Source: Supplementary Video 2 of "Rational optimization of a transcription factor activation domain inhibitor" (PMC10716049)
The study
The authors examine how the androgen receptor (AR), a hormone-activated transcription factor, behaves in vitro and in cells, and study small molecules directed at its disordered activation domain.

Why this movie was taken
It follows an AR variant whose native nuclear localization signal (residues 629-633, RKLKK) has been deleted, fused to eGFP (eGFP-AR-ΔNLS) and transiently expressed in live human PC3 prostate cancer cells. Cells were treated with 1 nM of the androgen dihydrotestosterone (DHT). The single grey channel is eGFP fluorescence, so brightness reports where the receptor is. The methods for this type of experiment describe spinning disk confocal imaging at 37 °C, z-planes 0.45 µm apart, one stack every 15 s; whether the frames are projections is not stated. The printed clock runs from 0.00 to 59.75 min over 240 frames; the paper does not say exactly how clock zero relates to DHT addition. Scale bar 10 µm.

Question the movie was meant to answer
Does the distribution of this receptor variant within the cell change over about an hour with hormone, and if so how, where and when?

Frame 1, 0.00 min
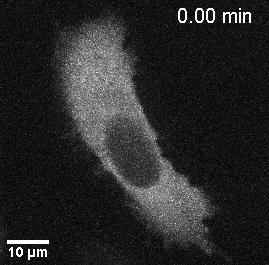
The androgen receptor is a hormone-gated transcription factor. From other work, unliganded receptor sits largely in the cytoplasm, held in a hormone-ready form by Hsp90-based chaperones. Dihydrotestosterone binding to the ligand-binding domain refolds the receptor and exposes the basic signal in the DNA-binding domain–hinge region, which importins use to carry it through nuclear pores to chromatin. There, wild-type receptor often gathers into nuclear foci, with the disordered activation domain contributing. Here the RKLKK part of that signal is gone, so the experiment separates hormone binding from import: can activated receptor still enter the nucleus, and if not, does it stay dispersed or reorganise in the cytoplasm?

At clock zero this elongated PC3 cell holds eGFP-AR-ΔNLS in its cytoplasm, filling both ends of the cell and the thin strips flanking a sharply excluded oval nucleus. That exclusion fits a fusion of roughly 125 kDa, too large to diffuse readily through pores. The nucleus is still brighter than the surroundings outside the cell, which could be a small nuclear pool or out-of-focus cytoplasmic light. The cytoplasmic receptor looks diffuse, its fine grain being mostly detector noise, with no convincing clusters. Because hormone timing is uncertain, this is a starting state, not necessarily a hormone-free one.

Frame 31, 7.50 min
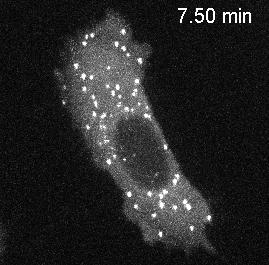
The receptor is condensing in the cytoplasm instead of entering the nucleus. eGFP-AR-ΔNLS stays diffuse through 2.50 min; a single faint focus shows on one nuclear flank from about 3.25 min, roughly a dozen foci by 4.00 min and more than 40 by 5.00 min, at both ends of the cell and along the nuclear flanks. The number levels off near 55–60 from about 6 min, and the foci then mainly grow and brighten. A lag followed by cell-wide appearance within about a minute suggests that a threshold was crossed: DHT binding probably loosens chaperone restraint and increases receptor self-association until clusters nucleate and recruit dispersed receptor.

The cytoplasm between foci supports recruitment: its brightness is nearly flat from 0.50 to 4.00 min, falls by about a tenth as the foci grow, and levels off by 7 min, a step that steady bleaching would not give.

In the study's wild-type movies, cytoplasmic foci also appear at about 3–4 min, so losing the import signal does not create the clustering. There, however, the nucleus already fills as foci form. Tyrosine-to-serine mutants show no such burst; together with the known importance of aromatic residues in AR's activation domain for condensation (PMC12947862), this favours aromatic contacts as its driver.

Here the nucleus does not fill, so import remains blocked. The few faint points over it may lie in cytoplasm above or below. Morphology alone cannot distinguish liquid condensates from aggregates or vesicle-bound receptor.

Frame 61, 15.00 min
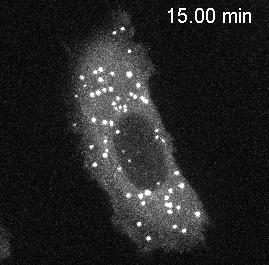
The receptor has moved from a burst of condensation into slower coarsening, with condensed and dispersed pools coexisting. No second wave of foci appears after 7.50 min. The population stays at several dozen, perhaps slightly fewer, with more large, round foci and fewer tiny ones beside the nucleus. Plenty of eGFP-AR-ΔNLS remains diffuse between them, as expected if nucleation lowered the free receptor enough to suppress new nuclei.

The foci are mobile, rearranging within about a minute and sometimes forming touching pairs, notably near the nuclear end facing the narrower half of the cell. Some pairs probably merge, but identities cannot be followed securely enough to show fusion or exclude ripening. Cytoskeletal stirring or transport probably moves them; the cell also reshapes, losing spiky protrusions at that end and smoothing an adjacent notch, which shifts its contents.

The nuclear interior stays dark, so import is still blocked. A few small points persist over it, mostly near its margin, and could still be cytoplasmic foci above or below.

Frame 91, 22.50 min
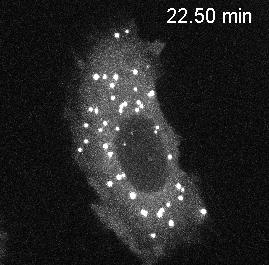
The condensed receptor is still coarsening: eGFP-AR-ΔNLS now sits in fewer, larger foci, falling from just over 50 to about 43, with gaps opening between them. The total area of bright foci does not fall with their number, so receptor is being gathered into fewer bodies rather than simply leaving the imaged depth, although some loss from view is possible.

The best evidence yet for coalescence is at the nuclear end facing the narrower half of the cell. Two neighbouring foci come together at 20.25 min, separate again by 20.75–21.00 min, meet and part once more at 21.25–21.50 min, and are replaced by one large focus at 21.75 min that is compact by 22.00 min and still single at 22.50 min. Repeated contact before a lasting union suggests that touching is not sufficient: a surface barrier or tethering may delay fusion, and some of the early contacts may be overlap in depth. Rounding afterwards would suggest liquid-like material. Other touching pairs persist, and ripening through the substantial diffuse pool could also contribute.

The cell keeps remodelling its edges, extending a broad flap beside the narrower half, so cytoplasmic movement probably brings foci together. The nucleus remains dark, with only a few faint points over it, so more than 15 minutes after condensation began there is still no sign of substantial import; wild-type receptor in the study's companion movie is by this stage mainly nuclear.

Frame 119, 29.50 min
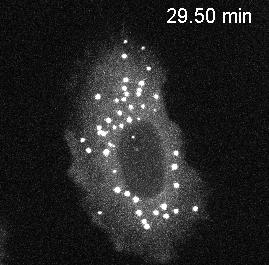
Condensation has settled into a slow phase in which foci are moved around more than they are lost. About 45 eGFP-AR-ΔNLS foci remain, so the earlier decline has nearly stalled. Tiny foci appear beside the nucleus on its broader cytoplasmic flank at 26.00–28.25 min; they could be newly nucleated or have moved in from another depth.

Two unions are now convincing. Where the narrower half meets the nucleus, two neighbouring foci at 23.25 min are replaced at 23.50 min by one larger focus that remains single. On the flank opposite the broader cytoplasm, a close pair meets by 26.50 min, is elongated until 27.00 min, and is a round focus at 27.25 min that stays single to 29.50 min. Rounding within about 15–45 s followed by minutes of persistence fits liquid-like fusion better than chance overlap. Contact still does not guarantee it: the double focus in the narrower half at 22.50 min appears as two separate foci by 23.75 min.

Foci in the wider half draw into a band toward the nucleus while a few lie near the cell tip. With the broad flap withdrawing and the edges reshaping, cytoplasmic flow or cytoskeletal transport is the likely cause.

The nucleus stays dark. One point over it brightens, probably a cytoplasmic focus above or below, so import still appears blocked.

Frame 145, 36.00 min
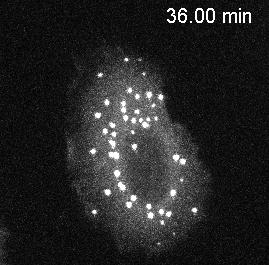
The condensed receptor is near a plateau: about 45 eGFP-AR-ΔNLS foci still coexist with a diffuse pool, so occasional merging is now roughly balanced by small foci forming or entering the imaged depth, including faint ones at the narrower end by 35.00 min.

On the flank opposite the broader cytoplasm, a focus is carried several micrometres along the nucleus at about 30 min to meet a neighbour, and a third joins them by 32.75 min. The three stay in contact for more than a minute, until at 34.25 min two have become one elongated body that is rounder by 34.50 min. This fits one coalescence after a long contact. The remaining pair touches until 35.25 min and then separates, showing again that contact alone is not enough. The fast carriage suggests cytoskeletal transport or local flow.

The point over the nucleus moves out to the perinuclear cytoplasm by 32.75 min, and a brighter focus later passes from the nuclear margin over the nucleus by 36.00 min. These paths support cytoplasmic foci lying above or below it. As the cell shortens and its wider tip retracts, the nuclear outline softens and the diffuse signal over the nucleus rises by roughly a tenth, with a smaller rise in the cytoplasm beside it. Thicker overlying cytoplasm would explain this, though a slow leak of receptor inward is not excluded.

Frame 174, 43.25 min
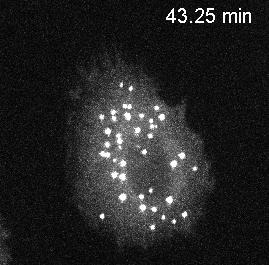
The receptor has resumed slow coarsening by a cluster of mergers: eGFP-AR-ΔNLS foci fall from nearly 50 to a little over 40 while a diffuse pool persists. Three unions cluster around the nucleus within about two and a half minutes. On one flank a joined pair is elongated from 40.50 min, briefly parts at 41.00 min, and is one round focus from 41.75 min. On the same flank, farther along, another pair repeatedly touches and separates before becoming one round, larger focus at 42.75 min. Beside the nuclear end, two of three neighbouring foci join by 42.25 min and are compact by 43.00 min. All three remain single to 43.25 min, so liquid-like fusion after hesitant contact is the simplest reading, with depth overlap still possible.

Foci nearest both cell ends shift toward the nucleus as the cell reshapes, probably carried by retracting cytoplasm or cytoskeletal transport, which would raise the rate of encounters.

The nuclear outline blurs as the diffuse signal over the nucleus climbs to about one and a half times its starting level, more steeply than in the cytoplasm beside it. The cell is shortening at the same time, so overlying cytoplasm probably accounts for much of it, but slow import would also fit. No nucleolar shadows appear, although they are evident in the study's wild-type cells once receptor is nuclear. A faint point over the nucleus, visible by about 40.25 min, brightens and drifts to the nuclear margin, as a cytoplasmic focus could.

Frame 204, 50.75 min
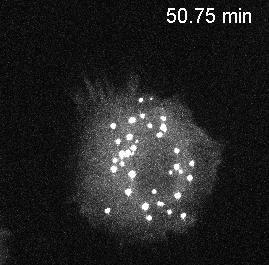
Coarsening continues while the cell contracts around its nucleus, with eGFP-AR-ΔNLS foci falling from a little over 40 to about 34. The broader cytoplasmic flank gives strong evidence for liquid-like fusion: two large foci touch at 46.50 min, form one elongated body by 46.75 min, relax to a round focus by about 47.75 min and stay single to 50.75 min. A second pair nearby touches at 47.50 min and is round by 48.00 min, and a third becomes single at 49.50 min. Relaxation over about half a minute to a minute, with minutes of persistence in the first two, is hard to explain by overlap in depth, and larger, rounder products fit surface tension. On the opposite flank, however, a joined body at 49.50 min separates again, so some contacts are only overlap or tethering.

The end richest in foci retracts, leaving thin, streaky extensions, and its foci are drawn into a loose perinuclear ring. Contracting cytoplasm probably crowds them and promotes encounters. The summed area of bright foci is roughly steady, so merging rather than loss from view explains most of the falling count.

The diffuse signal over the nucleus is now about 60% above its starting level, yet still clearly below the perinuclear cytoplasm. It stops rising steeply after about 46 min. Overlying cytoplasm in a contracting, probably thicker, cell is the likely main source, but slow import cannot be excluded. There is no nuclear accumulation of the wild-type kind, and a diffuse cytoplasmic pool persists.

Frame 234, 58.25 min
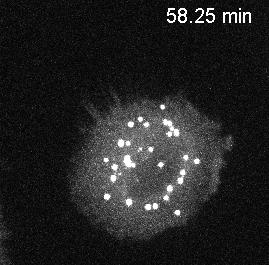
Slow coarsening of the condensed receptor continues: eGFP-AR-ΔNLS foci fall from about 34 to about 30, while a diffuse pool remains. The clearest consolidation is at the nuclear end away from the streaky extensions, where five neighbouring foci at 53.25 min become three by 58.25 min. One pair passes through an elongated body at 54.50 min and a compact one at 55.75 min, which fits successive liquid-like fusions. On the other side of the nucleus, a chain of foci stays bunched from 54.50 min without collapsing into one, so tethering or slow fusion may limit merging.

Two foci move from opposite nuclear margins over the nucleus by 53.25–53.50 min and stay there, probably in overlying or underlying cytoplasm. Another over the nucleus shrinks and is lost by about 57.50 min, through dissolution (as in ripening) or a change in depth.

The cell is nearly circular by about 54 min, and one edge then ruffles; many foci line the nuclear margin. The diffuse signal over the nucleus slips by roughly a tenth around 55 min and then recovers, a small reversal more easily explained by changing cytoplasmic overlap than by import. It stays clearly below the perinuclear cytoplasm, so nearly an hour of imaging shows cytoplasmic condensation without nuclear accumulation.

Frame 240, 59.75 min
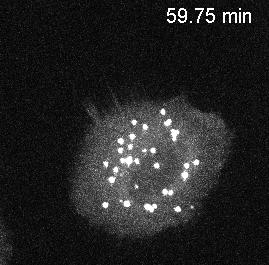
The condensed receptor shows another probable liquid-like fusion as coarsening slows. On the nuclear flank facing the ruffling edge, two eGFP-AR-ΔNLS foci, neighbours that already lay in contact before this interval, touch again at 58.75 min and form one elongated body at 59.00 min. Two lobes can still be made out at 59.25 min, and a compact focus is present at 59.50 and 59.75 min. Relaxation within about 45 s fits surface tension, but the movie ends before persistence can be tested, so depth overlap is not excluded. The neighbouring pair stays in contact for about a minute, turning without merging, so coalescence remains selective.

The count holds just above 30. On the opposite flank, a large focus resolves into two and a tight cluster spreads into several, so some apparent consolidation was probably close packing. A small point emerges near the nuclear margin at 58.50 min, likely from another depth.

The ruffled edge gives way to a broad, smooth lobe. The nucleus is still the dimmest part of the cell body, but the signal over it is about 60% above its level at clock zero; overlying cytoplasm is the likely main cause, with slow import not excluded. Over the hour, receptor thus condensed within minutes and coarsened in the cytoplasm without accumulating in the nucleus; without an untreated control here, DHT's causal role is inferred.

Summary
Androgen receptor is a hormone-gated transcription factor. From other work, androgen binding remodels its chaperone-held state and importin α helps carry it into the nucleus using a signal at the DNA-binding domain–hinge junction (PMC9487861), part of which is deleted here. At 0.00 min, eGFP-AR-ΔNLS is diffuse in the cytoplasm and excluded from the nucleus. One faint focus shows from about 3.25 min, a dozen by 4.00 min and more than 40 by 5.00 min. This lag and near-synchronous onset suggest that hormone-bound receptor crossed a self-association threshold. The cytoplasm between foci dims by about a tenth as they grow, as recruitment predicts. Tyrosine-to-serine mutants in a companion movie show no such burst, so aromatic contacts probably drive it.

Foci then coexist with a diffuse pool and slowly coarsen: about 55–60 from 6 to 13 min, about 50 at 15 min, 40–45 from 22.50 to 36.00 min, about 34 at 50.75 min and just above 30 at the end. Their summed bright area does not fall, so fewer, larger foci hold the material. Several pairs merge and stay single for minutes, most clearly at 26.50–27.25 and 46.50–47.75 min, whereas others touch and separate. Meanwhile the elongated cell retracts and rounds, and many foci come to lie around the nucleus. The signal over the nucleus rises by about 60% between roughly 27 and 46 min, but never reaches that of the perinuclear cytoplasm.

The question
Yes: the receptor redistributes within the cytoplasm, from diffuse to condensed, without nuclear accumulation. The movie shows this clearly for this cell. Frames at 0.00–2.50 min show the diffuse state, 3.25–7.50 min the onset throughout the cytoplasm, 15.00–59.75 min persistence and slow consolidation, and 50.75–59.75 min the perinuclear arrangement. In the study's wild-type movies, cytoplasmic foci appear at a similar time, but the receptor moves into the nucleus and most cytoplasmic foci fade within about 15–25 min. Deleting the signal therefore seems to prolong the cytoplasmic foci rather than create them.

It answers only partly whether hormone causes the change, because there is no untreated control and clock zero is not tied to DHT addition. Slow import cannot be excluded: the late rise over the nucleus coincides with cell shortening, partly reverses near 55 min and reveals no nucleolar shadows, all of which favour overlying cytoplasm, but depth is unresolved.

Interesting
1. Coalescence is selective. Some pairs round up within about 15–60 s, one only after parting twice, while others stay in contact or separate. Foci may differ in viscosity or surface composition, or be tethered to cytoskeleton or membranes. Confidence that some foci fuse is fairly high, because products stay single for minutes; depth overlap can still mimic individual contacts. Full z-stack tracking, photobleaching recovery at early and late times, and co-imaging of microtubules and membranes would test this.

2. Foci end up around the nucleus as the cell rounds. Retracting cytoplasm could carry them passively, or dynein could transport them; the rounding could reflect hormone response, light stress or ordinary shape change. The redistribution is clear, its cause uncertain. Inert tracer particles, dynein or microtubule inhibition, and vehicle and low-light controls would separate these.

3. Cytoplasmic foci last here but fade in wild-type cells as the nucleus fills. Import may drain the diffuse pool below a saturation concentration, so that foci dissolve, while blocked import keeps the pool, and the foci, in place. Part of the persistent pool could instead be unliganded or chaperone-bound. Confidence is moderate, because few cells are compared and expression may differ. Inducible import of this variant, calibrated cells spanning expression levels and DHT doses, and Hsp90 inhibition would test it.

